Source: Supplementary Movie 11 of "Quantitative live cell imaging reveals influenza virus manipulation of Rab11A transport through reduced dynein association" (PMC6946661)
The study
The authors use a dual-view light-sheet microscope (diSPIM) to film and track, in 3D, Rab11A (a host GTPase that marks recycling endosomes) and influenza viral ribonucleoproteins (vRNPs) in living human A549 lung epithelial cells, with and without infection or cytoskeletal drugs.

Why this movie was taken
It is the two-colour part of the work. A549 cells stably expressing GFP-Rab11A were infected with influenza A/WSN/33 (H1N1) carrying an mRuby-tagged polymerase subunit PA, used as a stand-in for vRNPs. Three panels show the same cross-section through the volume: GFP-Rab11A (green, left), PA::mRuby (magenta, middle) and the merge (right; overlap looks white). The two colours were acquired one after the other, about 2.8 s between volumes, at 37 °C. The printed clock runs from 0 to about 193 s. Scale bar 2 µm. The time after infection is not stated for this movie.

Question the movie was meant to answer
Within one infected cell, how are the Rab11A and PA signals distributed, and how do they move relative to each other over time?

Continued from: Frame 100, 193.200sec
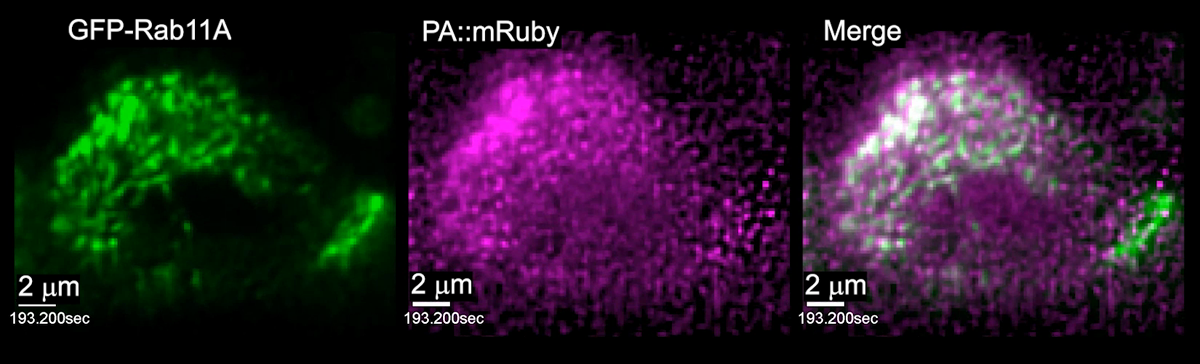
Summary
Influenza exports its genome segments from the nucleus as vRNPs. Other work shows that their polymerase binds Rab11A [PMC8906434], whether on recycling endosomes [PMC3120830] or on tubulated ER and coated vesicles, as reported in WSN-infected A549 cells [PMC5680169]. Here Rab11A and PA share a dense, probably apical, cytoplasmic cap over the presumed nucleus from 0 to 193 s, with weaker, diffuse PA in the nucleus. The cap's edge remodels continually. A strand over the nucleus breaks up by 21 s, regrows as a rod with matching PA, divides by 51 s, and its PA-rich piece withdraws by 68 s. Its outer pieces move away from the cap: one runs about 2 µm toward the base at 37–45 s, and two more part at 82–90 s. A later tubule gains PA by 121 s, grows (129–138 s), beads (140–152 s), joins an arch (166–168 s) and separates by 180 s. This suggests tubules being pulled, dividing and rejoining, although movement through the plane could mimic some steps. The dense cluster also reshapes, most clearly at 177–193 s. PA falls about 20% in the nucleus and 25–30% outside the saturated core, so bleaching probably explains most of the dimming.

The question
The two signals are distributed together and, at the micrometre scale, move together. Both are richest in the same cytoplasm, and their fine patterns match in the cap (correlation about 0.5 in the core, slightly negative when one is displaced). Changes from one volume to the next also correlate (about 0.2–0.35), while the Rab11A-bright neighbour shows no match, so bleed-through is unlikely. PA stays on the rod from about 21 to 66 s and returns with it, follows the later tubule out and back from about 115 to 165 s, and accompanies carriers below the nucleus. The match is incomplete: PA also lies in the nucleus, thin Rab11A strands at 70–80 s and after 185 s lack clear PA, and many margin strands are sharper in Rab11A. This favours vRNPs held on Rab11A membrane but does not prove attachment. I saw no long co-transport run, but volumes 2.8 s apart in one plane would miss fast ones: at the 1.45 µm/s average in MDCK cells [PMC3120830], a carrier would move about 4 µm between volumes. PA saturation, later noise and sequential colours also limit tracking.

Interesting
1. Rab11A tubules over the nucleus repeatedly lengthen, bead and separate along nearly the same line, at the edge of a rounded region that may be a nuclear lobe. They may follow a stable microtubule, a nuclear groove or the ER; Rab11a fission and fusion on ER have been seen in infected cells [PMC10695400]. I am fairly sure of the remodelling, less of the cause. Label microtubules, ER and the nuclear envelope, image faster in full 3D, and compare nocodazole or dynamin inhibition.

2. PA load differs between pieces of what looks like one membrane. The cluster-side rod carries more PA than the far punctum at 51–62 s, and at 82–90 s only one of two parting spots clearly keeps PA. Scission may share vRNPs unevenly, or the pieces may have been separate carriers in contact. My confidence is moderate for the unequal PA and low for the cause. Label segment RNA and NP, and follow many splits in 3D.

3. The neighbouring cell keeps an elongated Rab11A patch with almost no PA, unlike the infected cell's broad cap. Infection need not explain this, because uninfected control cells from the same study also hold Rab11A mainly on their apical side, and the neighbour is partly visible at unknown depth. Confidence in any infection effect on shape is low. Compare many infected and uninfected cells over time, including virus whose PB2 cannot engage Rab11A.

